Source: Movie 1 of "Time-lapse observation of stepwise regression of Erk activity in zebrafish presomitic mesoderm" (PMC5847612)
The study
The authors inject mRNA for a FRET-based Erk biosensor into one-cell zebrafish embryos to follow Erk activity, downstream of FGF signalling, in living embryos while somites form from the presomitic mesoderm (PSM).

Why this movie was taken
It is a test of the biosensor. An embryo at the 8-somite stage, mounted laterally in agarose at 28.5 °C, is filmed by confocal microscopy (10x objective) before and after adding SU5402, an FGFR1 inhibitor, at time 0. The biosensor is delivered to the whole embryo and carries a nuclear localisation signal. Colour shows the FRET/CFP ratio, the readout of Erk activity, as an intensity-modulated heat map from red (high) to blue (low); brightness reflects signal intensity. Single panel; one frame every 5 min, 13 frames, clock printed. No scale bar in the frames shown; the embryo's orientation is not stated.

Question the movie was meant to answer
Does the FRET/CFP ratio change after SU5402 is added, and if so where and how fast?

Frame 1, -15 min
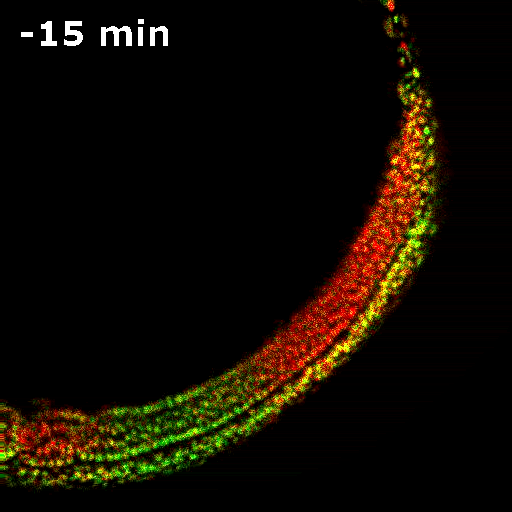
The presomitic mesoderm (PSM) is holding a posterior domain of high Erk activity next to a low-activity anterior domain. The embryo curves around the unlabelled yolk. I infer that the tailbud is the tapering end and that anterior lies along the opposite arm, where the tissue bulges into what are probably formed somites. The thin layer outside the dark cleft is probably neural tissue.

In earlier work, FGF ligands made in the tailbud and posterior PSM activate FGFR, then Ras, Raf, MEK and Erk, keeping cells immature. As the axis elongates, cells leave this influence, Erk falls and they become competent to form somites. The nuclear sensor reports the balance between Erk phosphorylating it and phosphatases reversing that.

Here, the ratio is high through most of the thick posterior mesoderm and drops over a fairly short distance into the anterior PSM, suggesting a boundary rather than an even slope. It rises again in the presumed somites, while the neural layer is mostly intermediate to low. Since the sensor was delivered to the whole embryo, these differences probably reflect signalling rather than where it is expressed.

SU5402 has not yet been added. If FGFR sustains this pattern, blocking it should let phosphatases lower the ratio; how fast, and whether the somites follow, remains to be seen.

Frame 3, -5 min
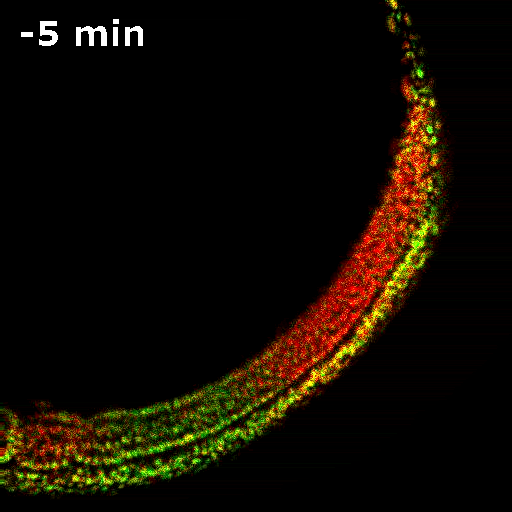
The posterior PSM is sustaining its Erk activity: over these 10 untreated minutes the ratio stays high through the thick posterior mesoderm, low in the anterior PSM and raised again in the presumed somites. The neural layer also holds its intermediate to low ratio. The sensor can be phosphorylated and dephosphorylated, so a steady ratio probably means that continuing FGF input is matching phosphatase activity. It also argues that handling and repeated illumination are not dragging the readout down by themselves, which makes this a useful baseline.

The anterior limit of the high-Erk domain keeps its place in the tissue once the embryo's slight shift is allowed for, so no regression shows yet. In untreated zebrafish a somite forms about every 30 minutes at this temperature, so only about a third of a cycle has passed, and no clear new somite border has appeared. The inhibitor is still to come; a fast drop across the posterior PSM would stand out against this stability.

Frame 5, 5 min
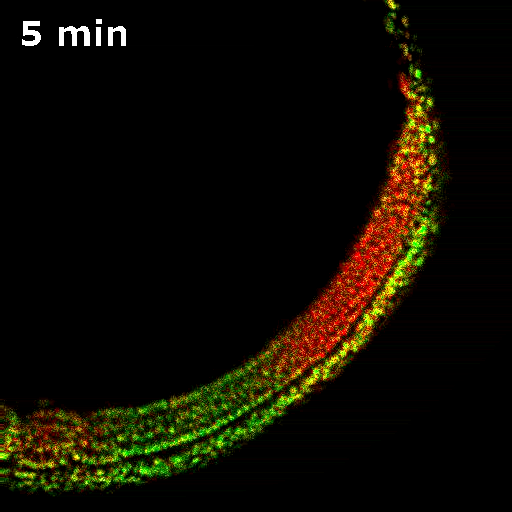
The posterior PSM is still holding its Erk activity 5 min after SU5402 was added: the ratio stays high through most of the thick mesoderm, with no collapse. A lag is expected, because the drug must cross the agarose and the embryo's outer layers and block FGFR's kinase domain. Active Ras, MEK and Erk must then run down, and phosphatases must reset the sensor. Which step limits the response cannot be told here.

The changes since the baseline are small and mostly arrived together in the 0 min frame. The tapering tailbud end, neural layer, presumed somites and anterior PSM all stepped down by 0 min, and most have held since. One shared step that then stops is too early and too uniform to credit to the drug; a disturbance or focal change as the medium was handled is likelier.

The anterior limit of the high domain has moved tailward by roughly half to two thirds of a somite length since -5 min. Part of this may be the same shared step, which shows most where the ratio is intermediate. Normal regression could supply the rest, since in other work the Erk border shifts in jumps, not smoothly (PMC6361423).

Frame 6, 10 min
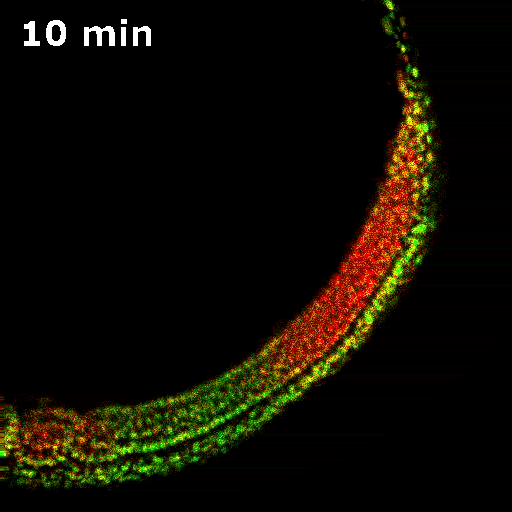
The posterior PSM is still sustaining Erk activity 10 min after SU5402 was added, with a high ratio through most of the thick mesoderm and no clear collapse. Its anterior limit lies where it did at 5 min, so cells at that boundary are not steadily losing Erk. The presumed somites and the tapering tailbud end also hold their level, so the drop they showed by 0 min has not become a trend.

The clearest candidate for a first response is the posterior neural layer, where more nuclei now read low. It held steady from 0 to 5 min, so this dip is separate from the embryo-wide step at 0 min. Those cells might meet the drug sooner, or might have less active Erk to lose; one small dip cannot decide. The small high-ratio patch beside the tailbud tip has also become more intermediate, but it is too dim to lean on.

The mesoderm is therefore probably still in the lag: either too little FGFR is blocked, or active Erk and phosphorylated sensor have yet to run down. Many posterior PSM nuclei read at the top of the display range, so a slight early fall there could be hidden. The ratio alone cannot separate these.

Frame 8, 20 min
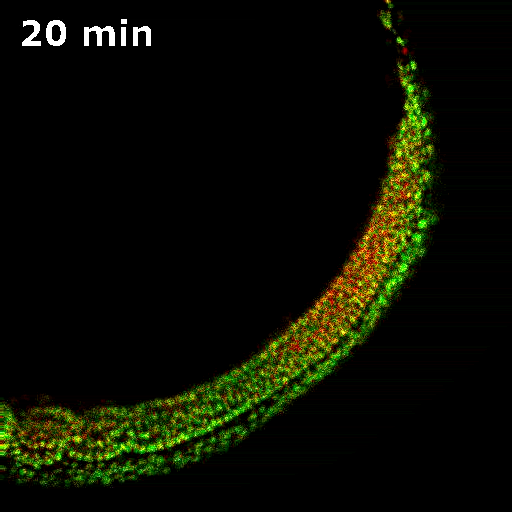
The posterior PSM is now losing Erk activity across its whole length, ending the lag I suspected at 10 min. The ratio slipped by 15 min, mainly toward both ends of the high domain, and by 20 min had dropped to intermediate through most of the thick mesoderm. Normal regression would move the anterior limit tailward and leave high activity behind it; here cells fall in place and the boundary blurs. With FGFR blocked, MEK probably no longer replaces the active Erk that phosphatases remove, and the sensor is dephosphorylated in turn.

The posterior neural layer falls with it and looks slightly ahead: it was intermediate at 10 min, mostly low by 15 min and low at 20 min. Its Erk therefore probably depends on FGFR as well. The lead may be partly apparent, because the mesoderm started near the top of the display range, where small losses do not show.

The loss is uneven: the tapering tailbud end reads low to intermediate, while mid-domain cells toward the yolk keep slightly more activity. Those cells may have started with more active Erk or met the drug later; a small focal shift could add to the difference. The presumed somites have also dropped. The anterior PSM, already low, changes little.

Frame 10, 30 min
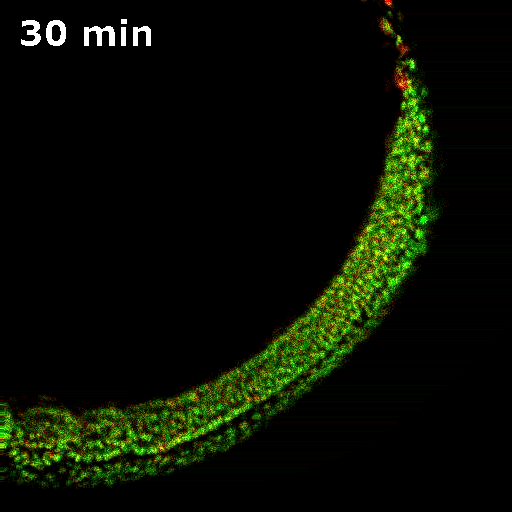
The posterior PSM has now lost nearly all the Erk activity that set it apart from the anterior PSM, so the boundary seen before treatment has almost disappeared. The mid-domain cells toward the yolk were the last to fall: a weakened patch remained at 25 min, and by 30 min they read low to intermediate like their neighbours. They were therefore delayed, not insensitive to the drug. Most of the decline falls between 15 and 30 min, so once the lag ends, phosphatases probably clear active Erk and reset the sensor within minutes.

The tissue keeps its shape and nuclear signal, which argues against cell loss. The presumed somites have dropped further, while the already low neural layer changes little. A few dim nuclei in the thin strand beyond the tailbud and beside its tip read high; they may use another receptor, but weak signal makes their ratio unreliable.

Segmentation is still under way: the furrow behind the second somite bulge, shallow at 10 min, has deepened since about 20 min and now marks off a somite of about the usual length. In other work, FGFR inhibition enlarges somites only after about three already determined ones have formed at normal size (PMC6063364), so this border fits cells committed before the block.

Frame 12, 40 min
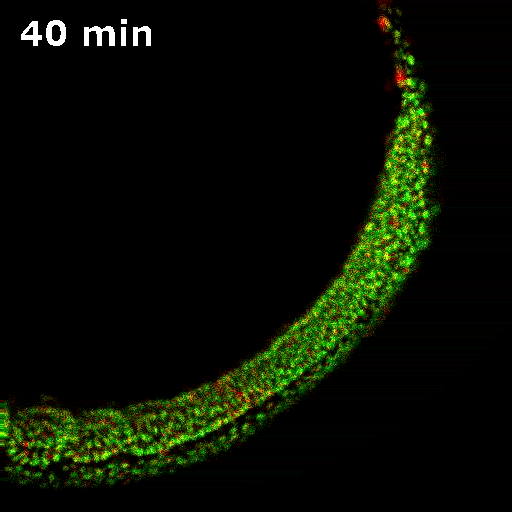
The posterior PSM has settled at a low level of Erk activity. The ratio slips a little further through the mid-domain by 35 min, then barely changes, and no high domain returns. The fall has therefore mostly run its course: with FGFR still blocked, phosphatases probably keep the sensor near its unphosphorylated floor. Any feedback that might reactivate Erk does not overcome the block here.

A small band of mixed, higher-ratio nuclei shows in the anterior PSM, just ahead of where the old Erk boundary lay. It is visible at 35 min and stronger at 40 min, so it is building rather than flickering. It could be a local Erk rise or a slow change in which cells lie in the focal plane. The high-ratio cluster beside the tailbud tip persists in all three frames. A similar patch was there before the drug and faded around 20 to 25 min, so cells or yolk material moving through the focal plane explain it at least as well as resistant Erk.

Segmentation continues at its usual spacing: the furrow behind the second somite bulge stays clear, and a fainter notch about one somite length behind it hints at the next border. Neither somite is enlarged. In other work, FGFR block enlarges somites only after about three predetermined ones have formed (PMC6063364).

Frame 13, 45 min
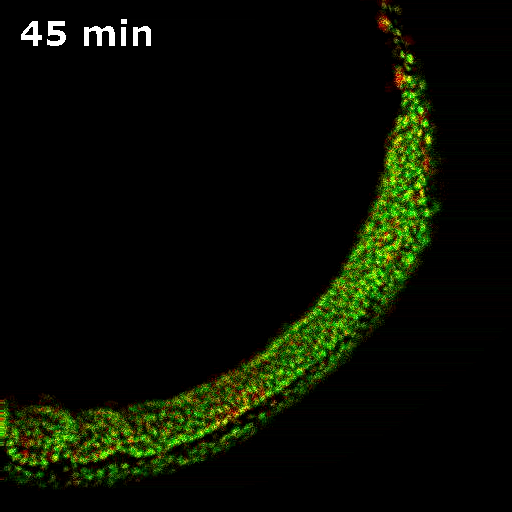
The posterior PSM is still held at its low Erk level 45 min after SU5402 was added, with no recovery and almost no further fall. Its nuclei read mostly low, with scattered intermediate ones. Over these 45 min the system has lagged about 10 min, fallen mainly between 15 and 30 min, then levelled off, so the high Erk domain probably depends on continuous FGFR signalling. There is no vehicle-only embryo here, and SU5402 can also inhibit other receptor kinases, so the movie alone does not prove FGFR specificity.

The higher-ratio nuclei in the anterior PSM are still present and slightly stronger, now mainly along the edge facing the cleft. This part of the anterior PSM therefore reads above the posterior PSM, a small reversal of the starting pattern. The rise has built over several frames, so it is not single-frame noise, but a local Erk rise and a change in the focal plane both remain possible.

The presumed somites stay low overall and are rounder than before treatment, with a clear furrow behind the second, so morphogenesis continues while Erk is low. These cells were probably committed before the block.

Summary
The posterior PSM keeps Erk active while cells ahead of it, in the anterior PSM, hold it low. In other work, FGF from the tailbud and posterior PSM drives this through FGFR, Ras, Raf and MEK, while phosphatases oppose it. Here the biosensor ratio is high in the posterior PSM, drops over a short distance, and rises again in the presumed somites; the posterior neural layer is intermediate. The pattern is stable from -15 to -5 min. At 0 min most regions below the top of the range step down slightly together, then hold, which is unlikely to be the drug. The anterior limit moves tailward by 5 min, part of which may be normal stepwise regression.

After SU5402 is added, the posterior PSM stays high at 5 and 10 min, slips by 15 min, and is intermediate by 20 min. The posterior neural layer falls alongside, from intermediate at 10 min to low by 20 min, and looks slightly ahead. Mid-domain cells toward the yolk fall last. By 30 min the boundary is almost gone, and the posterior ratio then stays low to 45 min. Cells lose activity in place rather than behind a moving front, as expected if phosphatases win once FGFR input stops. The presumed somites also drop but keep rounding, and the furrow behind the second deepens from about 20 min, marking off a somite of about normal length.

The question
Yes, the FRET/CFP ratio falls after SU5402. The largest drop is in the posterior PSM, with smaller ones in the presumed somites and posterior neural layer; the anterior PSM, already low, shows no comparable fall. Compare 10 min (high), 20 min (intermediate), 30 min (nearly uniform low) and 45 min (no recovery). The lag is about 10 min, and most of the fall comes between 15 and 30 min. Much of the posterior PSM starts near the top of the display range, so a small earlier fall could be hidden. In an untreated embryo from the same study, the posterior PSM and neural layer hold their ratio for 45 min and the somites rise slightly, so time and illumination alone do not explain the loss. A MEK inhibitor gives a similar loss in another embryo. FGFR specificity is still only partly answered: there is no vehicle control here, one embryo is shown, and SU5402 can inhibit other kinases.

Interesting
First, the presumed somites start with raised Erk and lose it. Somite cells may reactivate Erk through FGFR after leaving the low zone. I am fairly confident of the drop, less of the cause. Staining for phosphorylated Erk with and without a more selective FGFR inhibitor, plus a phosphorylation-dead sensor, would test it.

Second, mid-domain cells toward the yolk fall last. The same order is clearer in the embryo given a MEK inhibitor, so the delay does not seem to need a block at the receptor. These cells may start with more active Erk, have weaker phosphatases or meet either drug later. I am moderately confident of the delay. Single-nucleus tracking in 3D, with the drug's entry followed, would help separate these.

Third, higher-ratio nuclei build up in the anterior PSM near the old boundary from 35 to 45 min, finally along the cleft side, possibly a local Erk rebound. I have low confidence in that cause, because a focal shift could mimic it. The cluster beside the tailbud tip is also doubtful: it shows before the drug, fades at 20 to 25 min and returns by 30 min. Z-stacks, longer filming and uninjected embryos would test both.

